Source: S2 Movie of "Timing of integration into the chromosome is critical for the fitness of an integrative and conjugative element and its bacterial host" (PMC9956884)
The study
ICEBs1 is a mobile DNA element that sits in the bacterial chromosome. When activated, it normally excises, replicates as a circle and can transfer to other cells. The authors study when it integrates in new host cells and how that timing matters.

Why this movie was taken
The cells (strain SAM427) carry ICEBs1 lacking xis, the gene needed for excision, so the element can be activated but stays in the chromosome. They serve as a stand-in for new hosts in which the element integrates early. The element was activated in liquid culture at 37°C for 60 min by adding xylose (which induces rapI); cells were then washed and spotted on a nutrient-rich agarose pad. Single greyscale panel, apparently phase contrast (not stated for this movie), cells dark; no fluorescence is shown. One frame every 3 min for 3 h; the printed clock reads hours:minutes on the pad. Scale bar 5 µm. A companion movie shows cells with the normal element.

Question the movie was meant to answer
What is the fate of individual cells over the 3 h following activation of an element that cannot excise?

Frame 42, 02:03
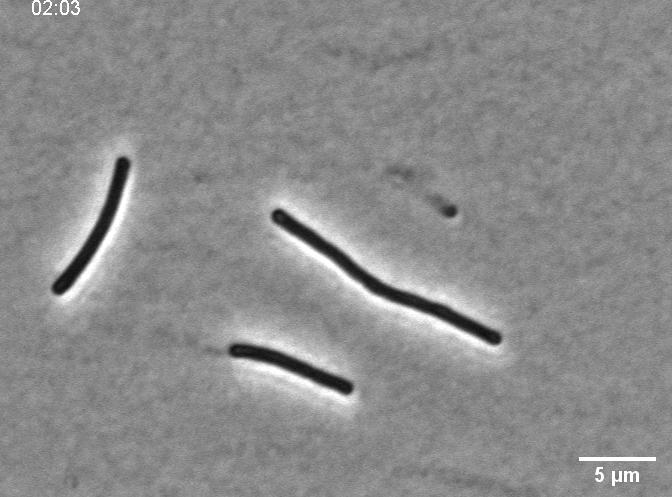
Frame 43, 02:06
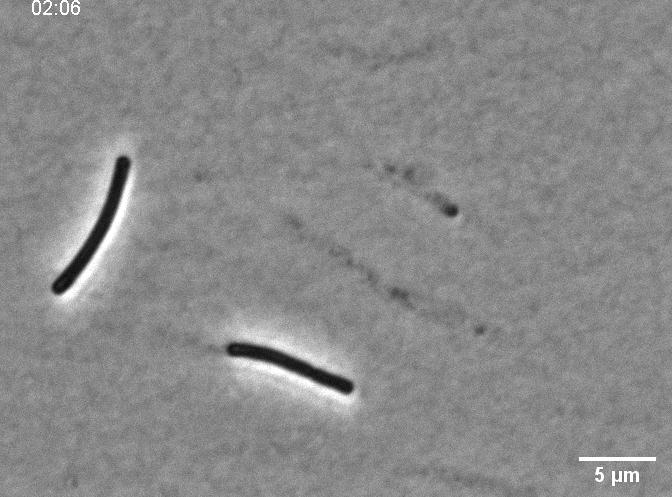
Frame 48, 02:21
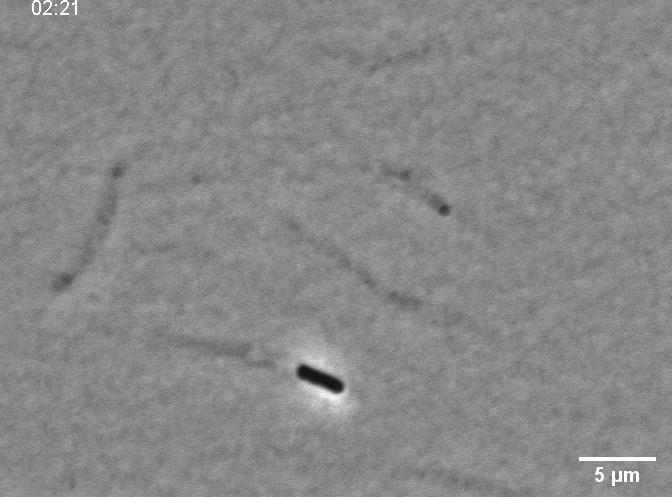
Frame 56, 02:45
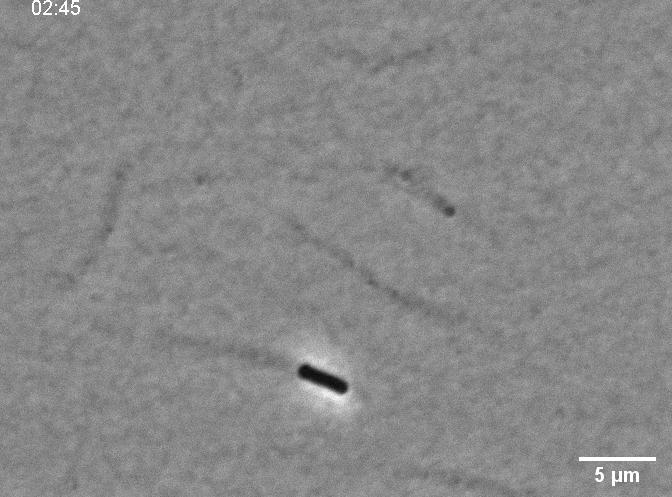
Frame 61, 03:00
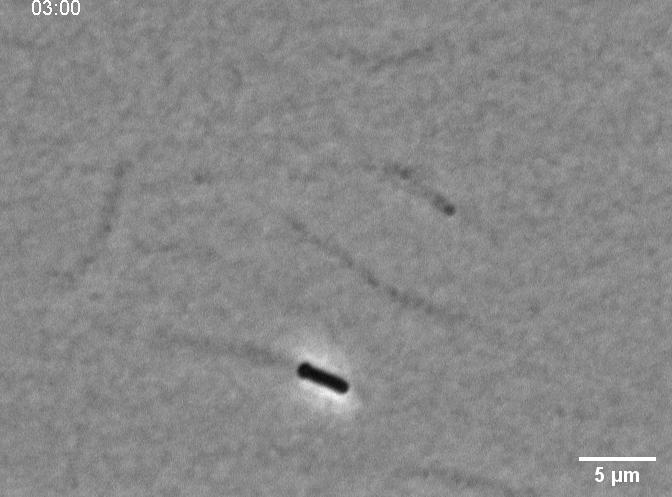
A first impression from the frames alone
A small compartment outlasts its attached sister's lysis by 48 min yet hardly grows. Seen: a notch is visible by 02:09, the inner part empties by 02:12, and the outer part of about 3 µm stays dense to 03:00, gaining only slightly in length. Inference: a completed septum sealed it off, but something else stops growth. It may lack a complete chromosome, may have received no active element copy, or may be dying slowly. Unequal segregation of the damaged element locus between sisters would be a new route to survival. One cell cannot decide.

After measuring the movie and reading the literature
One slow-growing cell outlives its bursting sisters
In a movie of bacteria whose mobile DNA element was switched on but could not leave the chromosome, one off-centre daughter cell stays intact and grows very slowly for at least 48 minutes after its sister bursts; most cells that outlived a sister burst later, so it may well be a late casualty, but this was not seen.

The movie cannot say why its last cell survives, or whether it would have lysed: it has no DNA, element or viability marker and stops at three hours.

When ICEBs1 is activated but cannot excise, most cells lyse. The last intact cell comes from the long pair. One descendant narrows about 2.8 µm from its outer pole, a third of the way along. The narrowing starts near 114 min, earlier than first reported, and reaches 0.64 µm at 129 min against a body width of 0.75 µm. Between 129 and 132 min the inner two thirds empty while the outer third stays dark. Separate lysis implies a closed septum. The remnant then lengthens from 3.17 to 3.55 µm between 135 and 180 min, a doubling time near 285 min, at steady density. It is neither a ghost nor fully arrested.

Slow growth is shared by some, not all, doomed cells. Of four other lineages in this movie, two slowed at least as much before lysing, one slowed to 148 min, and the compartment's own parent still grew with a doubling near 86 min when its inner part lysed. Outliving a sister is usually temporary: of six remnants across S2, S5 and S6, four lysed later, after lags of about 3, 27, 33 and 69 min, the last assuming 3 min frames. Two, including this one, were intact at the end.

In S6, one reporter-positive unlysed cell doubled in about 265 min and one unactivated chain in about 48 min late in the movie. That comparison, one against one in another strain, makes an inactive element unlikely in the S2 cell but does not exclude it. Against a simple slow-death reading, that S6 cell constricts by the last frame. In the 13 wild-type frames viewed, cells keep dividing.

The source paper covers this class: some cells that had activated the element and had abnormal chromosomes did not lyse and may have been destined to (S6 Fig). Among 191 cells it counts 29% mislocalized septa, 6% guillotined chromosomes and 8% anucleate cells, and S4 Fig shows an off-centre DNA-free compartment. What remains is one growth curve and a small count of sister lags.

My reading, about 65% likely, is a damaged, slow daughter sealed off from its sister that had not yet lysed. Lack of DNA is a plausible specific cause. Escape by unequal segregation of the damaged locus is not excluded but has no support here. Longer recording with DNA and element markers would decide.

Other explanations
(1) Anucleate or incomplete chromosome as the specific cause: about 20%, and it can overlap with the best reading. For: off-centre septum, small size, little growth; the paper counts 29% mislocalized septa, 8% anucleate and 6% guillotined of 191, and S4G-I Fig shows a DNA-free off-centre compartment. Against, indirectly: remnants in S4 and S5 contain DNA. Needs DAPI; cannot be run on S2. (2) Element not active in this compartment: about 5%. In S6 one reporter-dark chain doubled in about 48 min (99-132 min) while one reporter-positive unlysed cell took about 265 min. That is 1 against 1 in another strain, and a daughter can inherit reporter protein, so it weighs against but does not exclude. (3) Escape by unequal segregation of the damaged locus: about 5%; no fast regrowth in 48 min, later recovery not excluded. (4) Already dead but unlysed: about 4%. The paper reports about 25% shrinkage at propidium uptake, lysis on average within 12 min; this compartment keeps enlarging. (5) Focus, drift or threshold artefact: about 1%.

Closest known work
PMC9956884 (source; opened, passages and figures) is the nearest: activated, abnormal, unlysed cells, possibly destined to lyse, plus off-centre septa and unequal DNA. Left as new: only this one compartment's growth curve and the sister-to-sister lag counts. PMC9632896 (Tn916; opened, passages): cells with an activated element stop growing and dividing and most die; there killing needs orf17-16 and yqaR, not excision or replication. PMC6812849 (ICEclc division arrest by parA and shi; abstract only): element-active cells stop proliferating; other element and mechanism. PMC3584850 (S. aureus RecU; abstract only): septa over DNA and anucleate cells without a mobile element. PMC7547420 (B. subtilis segregation heterogeneity; abstract only): background.

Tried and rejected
Whether slowing before lysis is universal: no, 2 of 4 S2 lineages slowed as much, one to 148 min, one lysed at about 86 min doubling. My earlier wording that lysing cells slow 'as much' was too broad. Shrinkage at the sister's lysis: notch 2.88 µm from the pole at 129 min and length 3.17 µm at 135 min are measured differently; a small contraction is not excluded. Before lysis the outer part seemed to grow more slowly than the inner (notch-pole 2.78 to 2.88 µm while the whole went 8.21 to 8.83 µm), which would fit a sister difference, but notch localisation is too coarse. The S6 edge cell slides into view, so its growth was discarded. Whole-series fits to the S6 dark chain fail when its mask splits; only 99-132 min was used, and over 0-90 min that chain grew slowly too (doubling 143 min by extent), so dark cells are not fast throughout. S6 shows each time point as three frames, red only at alternate ones; S5 and S6 times come from captions. S4 DAPI objects could not be matched to cells.

